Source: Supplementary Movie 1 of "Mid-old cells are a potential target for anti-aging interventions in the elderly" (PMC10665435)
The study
The authors grow primary human fibroblasts (dermal, from foreskin) through increasing passages and sort them by doubling time into young (under 2 days), mid-old (5–7 days) and old (over 14 days). They compare gene expression, function and response to external stimuli between the groups.

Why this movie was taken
It is part of testing signal transduction in the three groups. Cells carry Erk1/2-KTR-mClover (green), a kinase translocation reporter: its cytoplasm-to-nucleus ratio reports Erk1/2 activity, rising when the reporter leaves the nucleus. Hoechst (blue) labels nuclei. Cells were starved in serum-free medium for 24 h, then given 20% serum. Layout: three columns, young, mid-old and old; green on top, blue below, same fields. Live widefield fluorescence, 60x objective, one frame every 15 s for 30 min after serum; the printed clock runs from 0.00 to 30.00 min. Scale bar 50 µm.

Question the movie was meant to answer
Does the distribution of the Erk reporter between nucleus and cytoplasm change after serum, how fast, and does this differ between young, mid-old and old cells?

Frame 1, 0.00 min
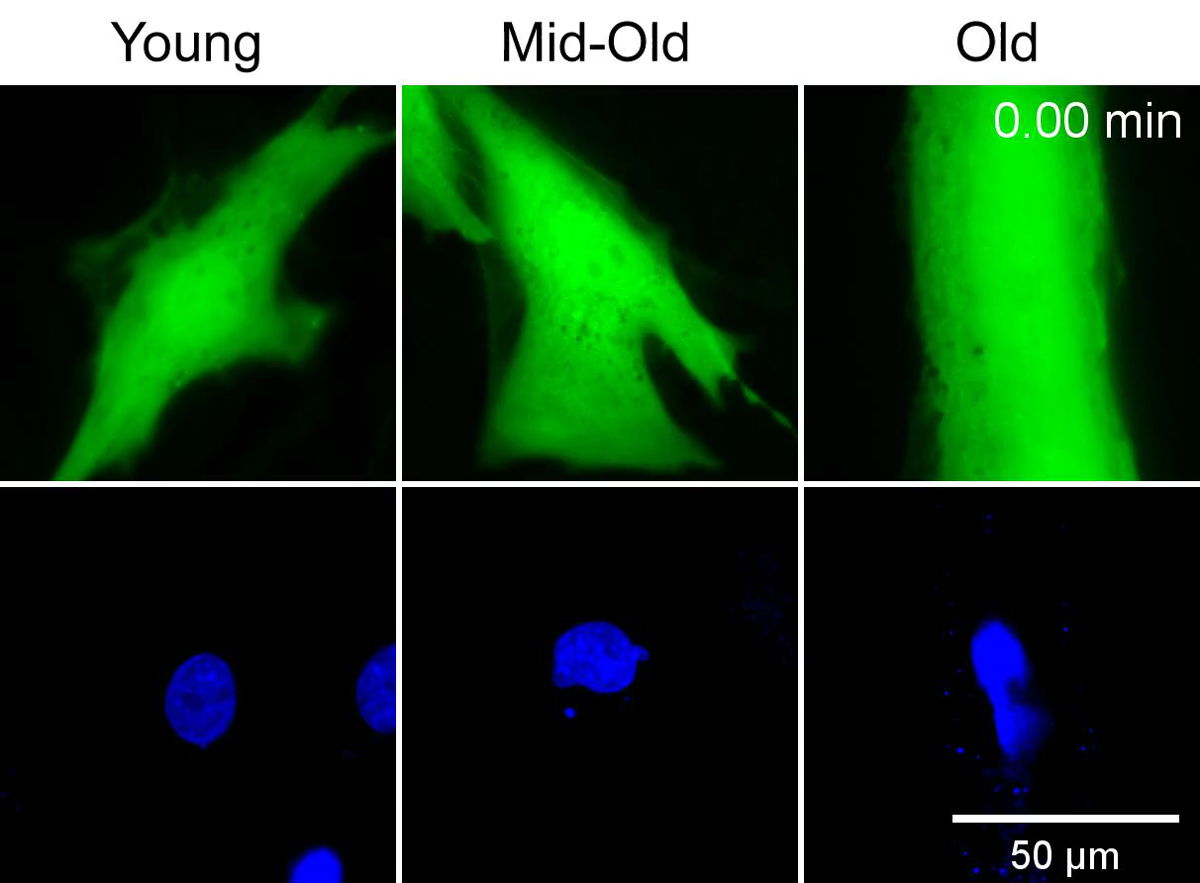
These fibroblasts carry a reporter that shuttles continuously between nucleus and cytoplasm. Growth factors in serum activate receptors and, through Ras, Raf and MEK, switch on Erk1/2. Active Erk binds the KTR and phosphorylates it, which weakens its nuclear import signal and favours export; when Erk is off, phosphatases let the reporter return. Nuclear emptying therefore reports kinase activity, with a lag set by transport. After 24 h without serum the pathway should be near its floor, and the serum step asks how quickly and how far each age group can respond.

At 0.00 min the young and mid-old cells look consistent with low Erk activity: the KTR is about a fifth brighter over the nucleus than around it, and no nucleus is emptied of reporter. Thick cytoplasm adds to this brightness in widefield, and part of the mid-old nucleus is clipped, so its enrichment is a minimum. The old cell differs. Its whole central band is bright, and the reporter over its nucleus is only a few per cent above the band beyond it. Either thick cytoplasm hides a nuclear pool or the reporter is not strongly nuclear to begin with.

The nuclei already differ: the young one is a smooth oval, the mid-old one carries a bleb with a small Hoechst-positive body nearby, possibly a micronucleus, and the old one is elongated and irregular among scattered cytoplasmic puncta. The old cell spans the whole field as a band about 42 µm wide, as expected of enlarged, late-passage fibroblasts.

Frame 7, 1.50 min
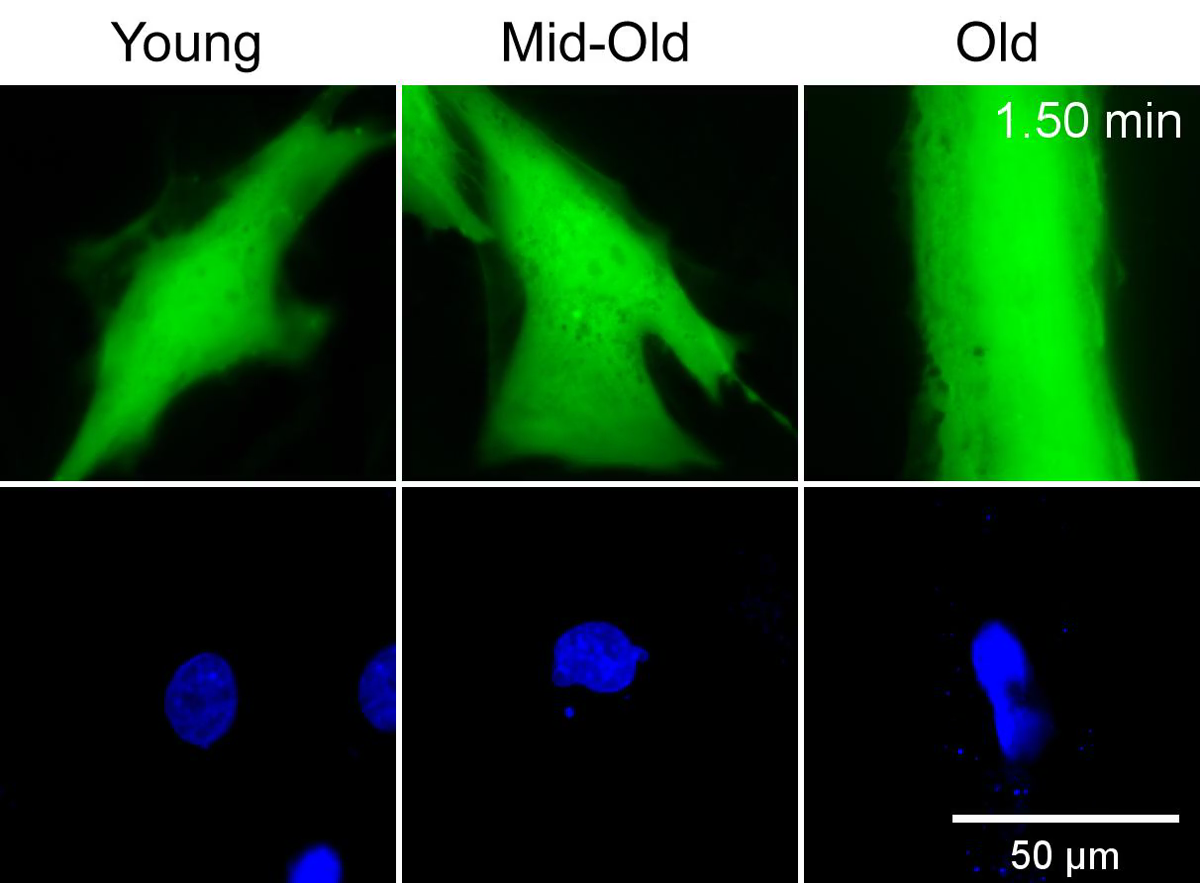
None of the three fibroblasts has visibly exported its Erk reporter after 1.5 min. In the young and mid-old cells the KTR still fills the nucleus marked by Hoechst, with no dark nuclear area and no cytoplasmic gain; in the old cell the nucleus still cannot be told apart from the bright central band. This does not mean the pathway is silent: in other cultured cells, receptor and MEK activation can begin within a minute or so of growth factor, but Erk must then phosphorylate enough reporter for export to outpace import. No age difference in response time can be read yet.

The old cell's thin margin does not visibly change either. The rounded, reporter-free gaps along one side were present when serum arrived and keep their size and contrast. They may be vacuoles or other organelles that exclude the reporter, and nothing so far ties them to serum-driven ruffling or fluid uptake. The nuclei keep their shapes, including the mid-old bleb.

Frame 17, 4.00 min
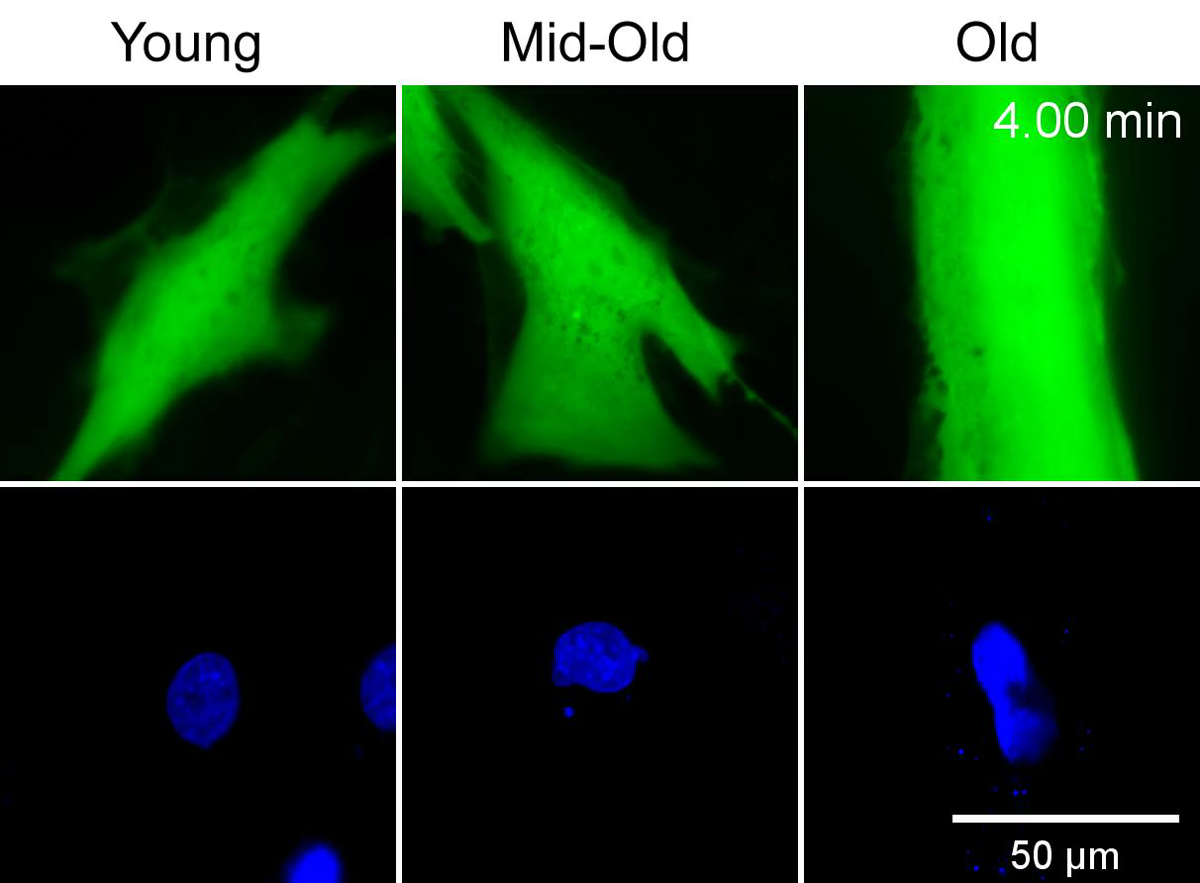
None of the three fibroblasts shows net export of the Erk reporter by 4 min. In the young and mid-old cells the KTR still fills the nucleoplasm, and small dark spots within the nucleus, probably nucleoli that exclude the reporter, still stand out against it. Both cells have dimmed by roughly 10–15% since serum, but nucleus and cytoplasm fade together. That fits bleaching, with some focus drift in the young cell as its Hoechst edge softens, better than translocation, which should move signal from one compartment to the other. Either Erk activity is still building, or the phosphorylated fraction is too small for export to outpace import; the movie cannot separate these. In other cell types, KTR export typically becomes clear several minutes after stimulation, so this delay does not yet mean a weak response.

In the old cell, the reporter-free gaps along the margin persist with little change in contrast since the start, so they are stable structures rather than flicker, and no serum-driven vesicle growth is evident. Its nuclear region is briefly bright enough to clip, so nuclear export cannot be judged and the age comparison remains open.

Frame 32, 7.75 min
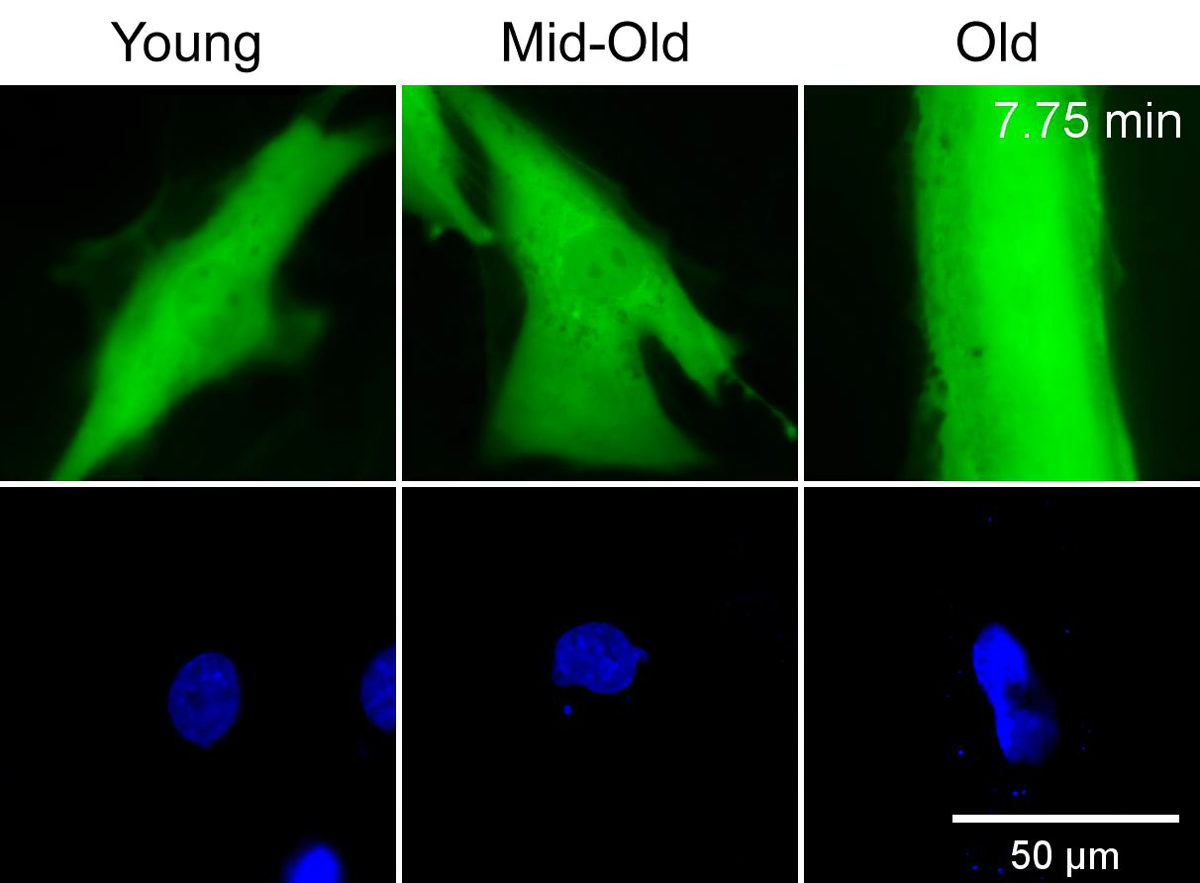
Serum signalling has now reached the reporter: in the mid-old and young fibroblasts, KTR export has begun to outpace import. The nucleus starts losing reporter relative to cytoplasm at about 5 min in both cells, and the loss becomes visible at around 7 min. The mid-old nucleus, about a fifth brighter than its surroundings at 4 min, is by 7.75 min a disc dimmer than the cytoplasm just around it. The young nucleus shows only a faint darker oval, although its relative loss is similar in timing. Each dim area repeats the shape of its Hoechst nucleus, once a shared offset of about 3 µm between the two channels is allowed for, so bleaching or focal drift alone explains it poorly. Erk has probably been active for some minutes, with phosphorylation and transport delaying the readout. Export is still partial, since nucleoli remain darker than the nucleoplasm, although cytoplasm above and below the nucleus also adds light.

The old cell shows no nuclear outline, but its thick, bright centre could hide modest export. One cell per group cannot establish an age-related difference in speed.

The mid-old cell's neighbour also raises a small bright protrusion near its tip from about 5 min, possibly serum-induced, Rac-driven actin ruffling.

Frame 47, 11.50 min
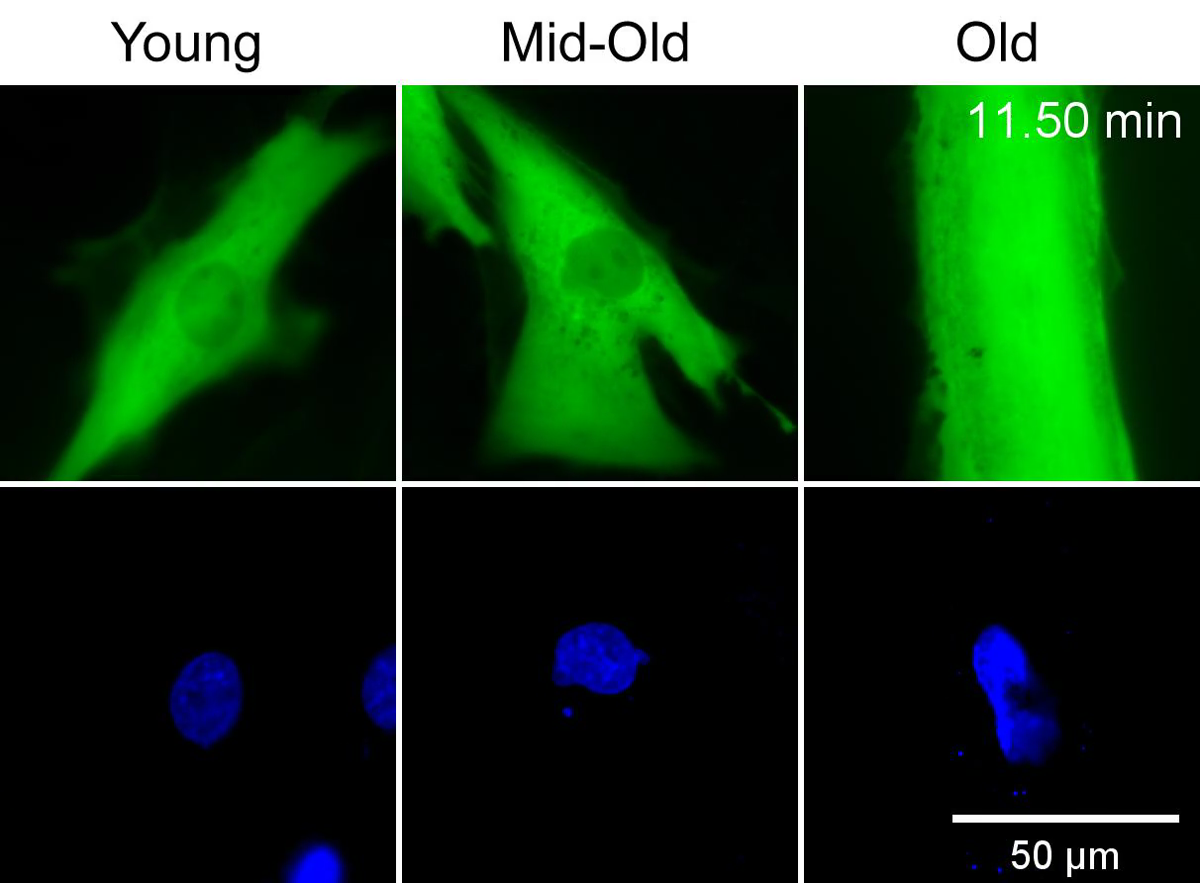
Erk activity is now high enough for KTR export to exceed import clearly in both the young and mid-old fibroblasts. The young nucleus, barely outlined at 7.75 min, becomes a distinct oval by about 9.5 min and keeps dimming relative to its surroundings. The mid-old nucleus darkens progressively and has the sharper boundary by 11 min, while its perinuclear cytoplasm stays bright, as expected if reporter is moving out rather than bleaching. Hoechst stays about equally sharp, which argues against focal drift. The gradual decline probably reflects a growing phosphorylated pool working its way through nuclear pores, so Erk itself may have risen faster than the reporter shows. Neither nucleus looks empty, through incomplete export, out-of-focus cytoplasmic light, or both.

The old cell still shows no dim area matching its Hoechst-stained nucleus. Its centre is bright but not clipped here, so a response like the mid-old cell's now looks less likely, though cell thickness could still mask a weaker one. The neighbour's bright protrusion has subsided, so that ruffle lasted only a few minutes.

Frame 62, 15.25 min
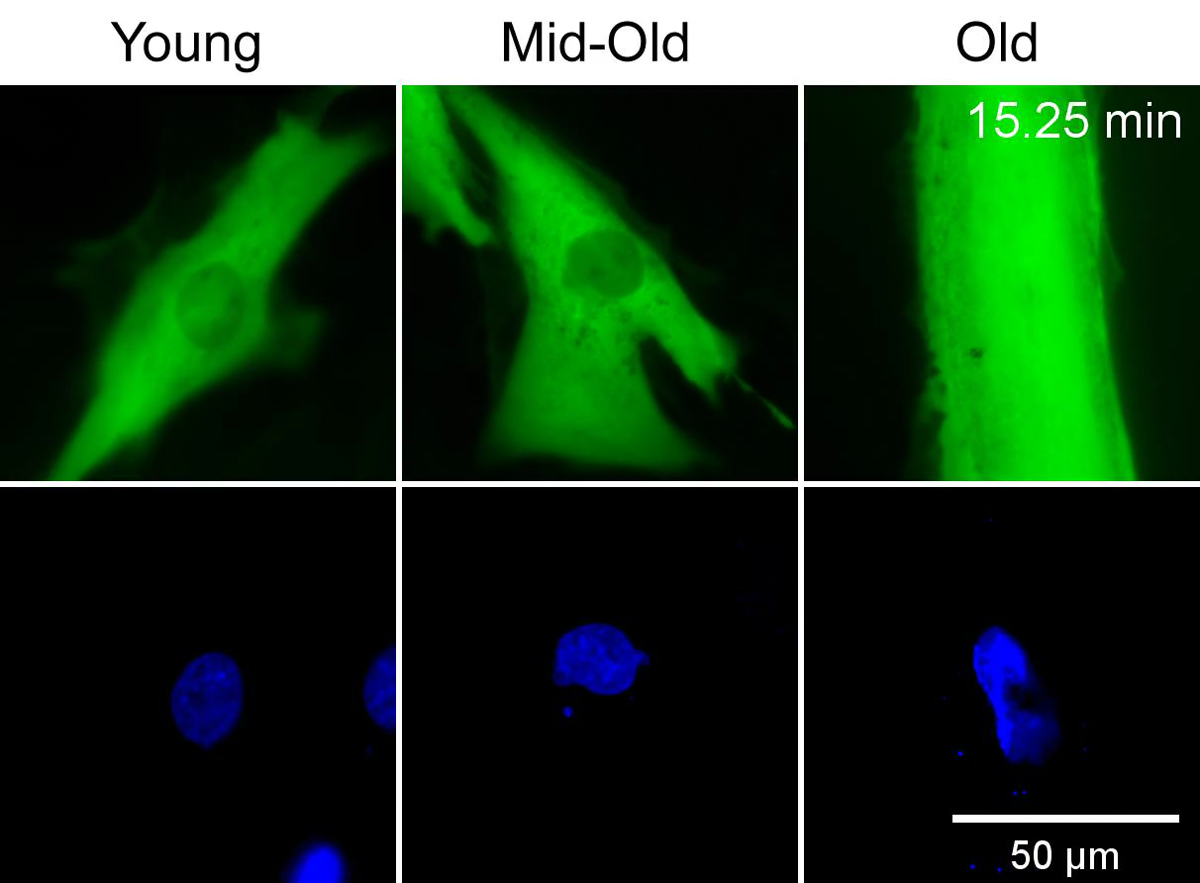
Erk signalling is being sustained rather than falling back. In the young and mid-old fibroblasts nuclear KTR keeps falling relative to cytoplasm across the whole interval, more slowly than before and with no sign of re-entry. Most of the mid-old shift came before 11.5 min, but its cytoplasm-to-nucleus ratio still rises by about a tenth, and one of its nucleolar spots stands out less, as expected when the nucleoplasm around it loses reporter. The young nucleus becomes a clearer oval, still with less contrast than the mid-old one. A fall in brightness of the whole mid-old cell near 12–13 min affects both compartments and is not translocation.

The slowing suggests export and import are approaching a new balance, with Erk phosphorylating reporter about as fast as phosphatases reset it. A plateau in the KTR need not mean constant kinase activity, because its response may be limited.

The young cell also begins to push a small, thin projection from its forked end, from about 13 min. Serum-driven actin ruffling or spreading is a likely cause.

The old cell still shows no dim area with the shape of its nucleus. Its centre is below clipping, so a loss as large as the mid-old cell's should show; a weaker or absent response is increasingly plausible, with cell thickness the main reservation.

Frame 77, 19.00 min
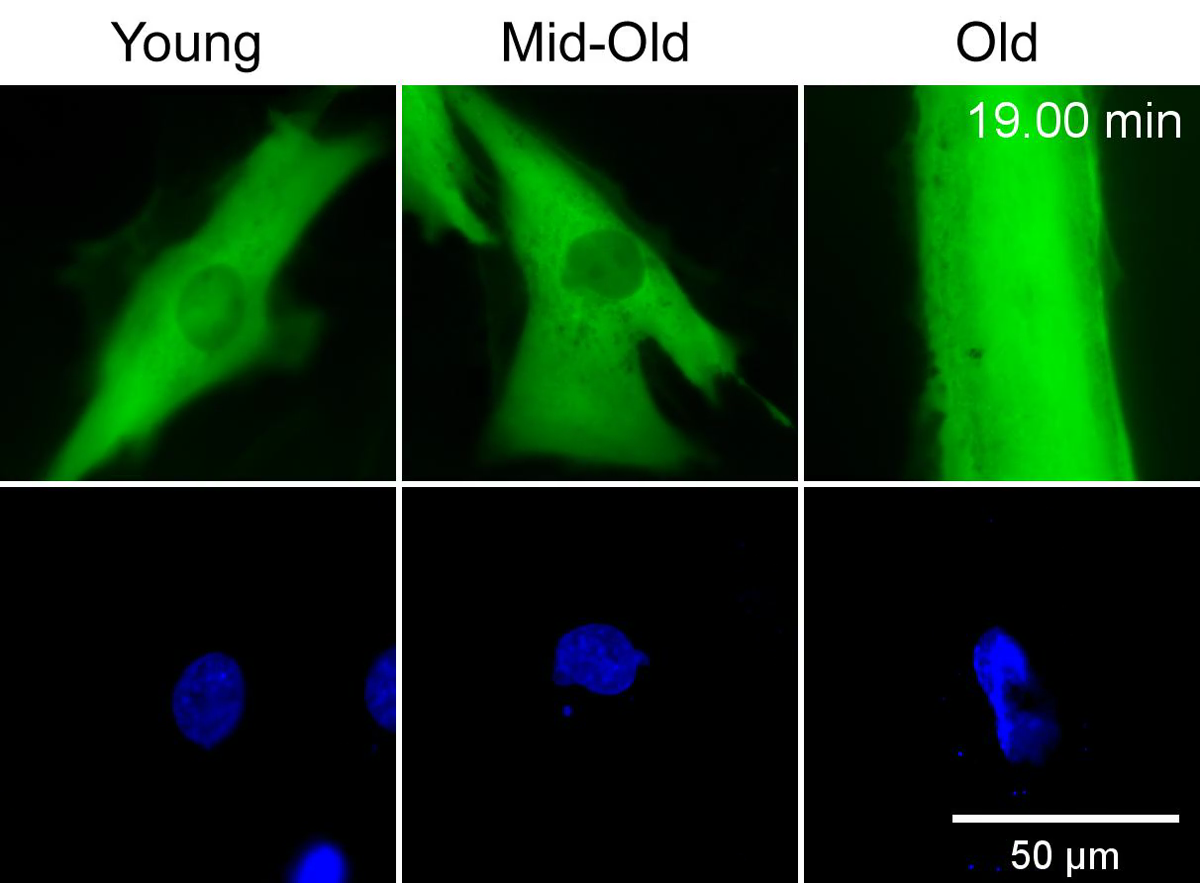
Erk signalling holds through this interval: the KTR stays depleted from the young and mid-old nuclei, with no visible re-entry and little further loss. Export and import therefore appear close to balance in both cells, which strengthens the plateau reading, although this cannot show whether kinase activity is itself steady. The mid-old nucleus keeps the sharper contrast, but differences in cell thickness could contribute.

The young cell's response now includes its edge: the thin projection at its forked end more than doubles in area between 15.25 and 19 min and comes to a point. This is probably actin-driven protrusion stimulated by serum, on a slower schedule than the reporter. In the mid-old cell, the reporter-free gaps beside the nucleus, present since the start, do not change; they are probably vesicles or other organelles that exclude the cytosolic reporter.

The old cell dims a little, probably through bleaching, yet no area shaped like its Hoechst-stained nucleus emerges. That makes strong export less likely still, while its bright, thick centre could hide a weak response.

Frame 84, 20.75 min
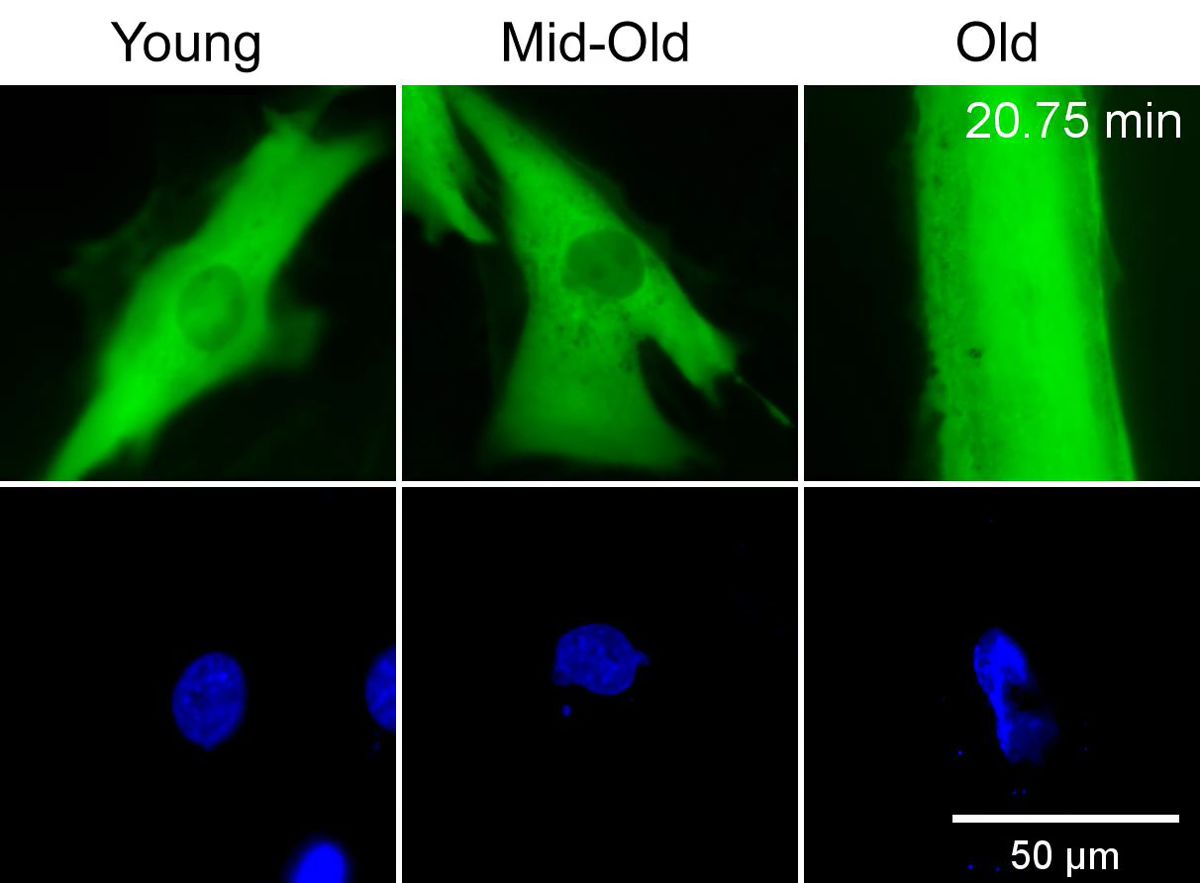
Erk signalling persists with no visible change in the balance of reporter transport: the KTR stays depleted from the young and mid-old nuclei at 20.75 min, with neither re-entry nor clear further loss. Any feedback that may be damping the pathway has not yet lowered kinase activity enough for import to win.

The young cell brightens abruptly at 20 min, within one 15-s frame, but nucleus and cytoplasm rise together by about 15%, its Hoechst signal jumps by roughly a quarter, and the neighbouring nucleus brightens too. That points to illumination or focus rather than Erk activity, and it is far too quick for new reporter to be made and mature. Its nucleus remains a dimmer oval, with a brighter middle that may be retained reporter or overlying cytoplasm.

In the mid-old cell, the reporter-free gaps beside the nucleus persist, favouring real vesicles or organelles over flicker.

The old cell's central band dims a little more, yet still reveals no nucleus-shaped depletion. A weak or absent response remains the likelier reading, though cell thickness could hide a small one.

